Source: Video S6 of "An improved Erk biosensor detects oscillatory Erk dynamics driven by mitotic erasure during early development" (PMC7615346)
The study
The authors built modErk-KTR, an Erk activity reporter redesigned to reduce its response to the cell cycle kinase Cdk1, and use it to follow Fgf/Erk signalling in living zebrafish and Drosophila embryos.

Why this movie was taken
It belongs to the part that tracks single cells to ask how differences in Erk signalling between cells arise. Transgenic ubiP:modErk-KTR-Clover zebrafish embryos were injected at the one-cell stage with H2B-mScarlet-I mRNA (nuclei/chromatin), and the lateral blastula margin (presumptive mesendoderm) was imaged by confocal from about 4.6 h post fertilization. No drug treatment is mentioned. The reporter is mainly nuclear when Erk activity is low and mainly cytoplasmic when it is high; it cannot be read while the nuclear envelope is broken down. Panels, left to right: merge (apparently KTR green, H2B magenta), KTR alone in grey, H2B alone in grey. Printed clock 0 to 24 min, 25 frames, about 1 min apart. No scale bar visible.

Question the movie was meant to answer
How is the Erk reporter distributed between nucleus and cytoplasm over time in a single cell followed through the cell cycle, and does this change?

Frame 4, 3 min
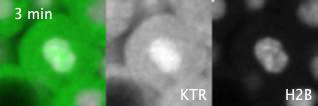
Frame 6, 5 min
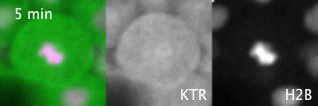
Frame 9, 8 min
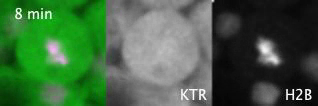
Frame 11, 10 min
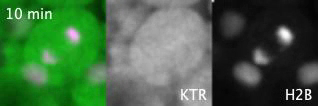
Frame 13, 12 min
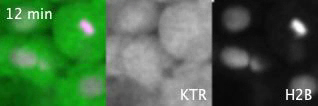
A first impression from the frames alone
The prophase nuclear KTR peak is stronger and faster than the post-mitotic nuclear state. Seen: KTR is even at 2 min and the nucleus is strikingly bright at 3 min, the strongest nuclear contrast of the movie. The daughters reach a weaker excess (about 1.2-1.3 in the notes) and stay there for minutes. If both states only meant 'Erk off', similar plateaus would be expected. Inference: prophase may add a process beyond loss of Erk activity, such as a mitotic-entry surge in import, a failure of export, or very active phosphatases. Alternatively the daughters may keep some Erk activity, or have small, blurred nuclei that dilute the measured ratio. Cdk1 acting on the reporter itself should push it outward, so it does not explain the peak.

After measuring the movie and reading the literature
Fast nuclear reporter surge before division, not uniquely strong
Just before the one zebrafish embryo cell in this movie divides, an Erk reporter rushes into its nucleus within a minute, but its daughters later become about as nuclear, and the paper's averages over 56 mothers and 110 daughters show no stronger peak before division.

No available movie contains the decisive controls: an inert shuttling cargo, an envelope marker, or a MEK-inhibited cell entering mitosis. The count that does exist goes against a stronger prophase peak: in Figure 7C, 56 mothers average about -0.40 log2(C/N) one minute before mitosis and 110 daughters -0.43 to -0.49 just after. Many individual sisters lie below -0.5 at five minutes.

What is seen here is one division. The Erk reporter, excluded while Erk is active, rushes into the nucleus: nuclear-to-cytoplasmic ratio 0.84 to 0.99 over two minutes, then at least 1.39 in the next, while daughters climb about 0.1 per minute. Cytoplasm dims as the nucleus brightens, so it is relocation. The peak is clipped in both panels and is only a lower bound. One daughter reaches 1.38 and the other 1.52 beside dim surroundings. Under stricter cytoplasm settings the early daughters stay at 1.22-1.36 against 1.36-1.43 for the mother, which favours the first reader modestly; small new nuclei are probably diluted by blur, on assumed dimensions.

In the Drosophila movie the fast step repeats across 39 nuclei, median 0.93 to 1.10 in one minute, and new nuclei fall to 0.93-1.00. That ranking also favours the first reader, but the frames include mitotic chromatin and daughter Erk state is unknown.

A process beyond Erk loss is suggested by a plotted but undiscussed curve. In Figure S7H a reporter that cannot be phosphorylated at its NLS sites moves from about -0.23 to -0.50 in the last minute (n=20), and the phosphomimetic from +0.66 to +0.40 (n=22; a check, read by eye). The authors explain the latter by envelope leakage, which should carry the former the other way. A shared transport change would explain both; leakage in one plus geometry or sampling in the other would too. Wild type there reaches only -0.26 (n=10), so its size needs no extra process.

P-Erk falls in prophase, but the reporter takes 40-70 minutes to respond to MEK inhibition and 2-3 before mitosis. Loss of Erk alone cannot set that pace; the authors infer high phosphatase activity.

The nuclear rush and nuclear daughters were seen earlier in zebrafish skin. Faster cyclin B1 import in prophase is known; an NLS cargo leaks out in chicken cells.

Verdict: fast, confirmed in this cell; stronger, not supported in zebrafish averages; phosphorylation-independent component possible, mechanism untested.

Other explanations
1. Erk loss plus high phosphatase activity only (authors' view): explains most of the swing; not the AAA step. 40%.
2. Prophase transport change (import up or export down): AAA and EEE step inward by about 0.26-0.27 at -1 min; untested with inert cargo. 30% that it contributes.
3. Envelope leakage: invoked by the authors for EEE. It drives N/C towards 1, so cannot make the 1.39 excess or AAA's move away from 0. Rejected for the peak; likely for some of EEE.
4. Geometry (rounding, condensation, less blur): could deepen AAA but should also deepen EEE exclusion, which shrinks. Leakage in EEE plus geometry in AAA is a live combined alternative. 20-25%.
5. Residual or early returning Erk activity lowers daughters: not needed on average in zebrafish, possible for single marginal daughters and for the fly nuclei. 15%.
6. Display artefact: clipping hides height rather than inventing it, and cytoplasm falls as the nucleus rises. Under 5%.
7. Chromatin binding: only 1.05-1.10 over chromatin after breakdown; too small in zebrafish, but could matter for the fly 3-5 min values.
8. Cdk1 acting on the reporter: expected outward and engineered away.

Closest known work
Nearest outside paper: PMC6170801 (DREKA zebrafish, opened at its mitosis passages): the original ERK-KTR in skin epithelium jumps to the nucleus just before cytokinesis and stays nuclear in both daughters. Same pattern; older Cdk1-sensitive reporter, no peak comparison.
PMC7615346 (source, opened): same event, quantified.
PMC8175085 (opened): endothelial reporter nuclear through division, possibly envelope breakdown; asymmetric daughters.
PMC8823707 (opened): in chicken DT40 prophase 3xGFP-NLS leaks OUT, opposite to AAA here.
PMC13434721 (opened): in HeLa, condensation, envelope tension and pore dilation speed cyclin B1 import; cites possible import-machinery changes.
PMC2856909 (Gavet and Pines 2010): unavailable, not read.
PMC9167624 (opened): nothing on prophase found by keywords.
Left as new: only the undiscussed inward step of the non-phosphorylatable reporter, already plotted in Figure S7H.

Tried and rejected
Recovering the clipped peak from the merge: failed, green copies the grey panel (slope 1.00-1.01) and is clipped too. First segmentation merged D2 with a passing nucleus and included label text; replaced by seeded masks, though D2 at 19-21 min may still be contaminated. The neighbour nucleus (1.17-1.34) has loose seeds and unknown history, so is not an Erk-off standard. Drosophila S7 was first judged only by eye, then measured; it goes against parity of prophase and daughters but cannot separate mitotic chromatin from prophase nuclei. Scale and axial blur were assumed, so no volume-corrected ratio is claimed. Searches returned no title or abstract comparing the prophase KTR peak with daughters.

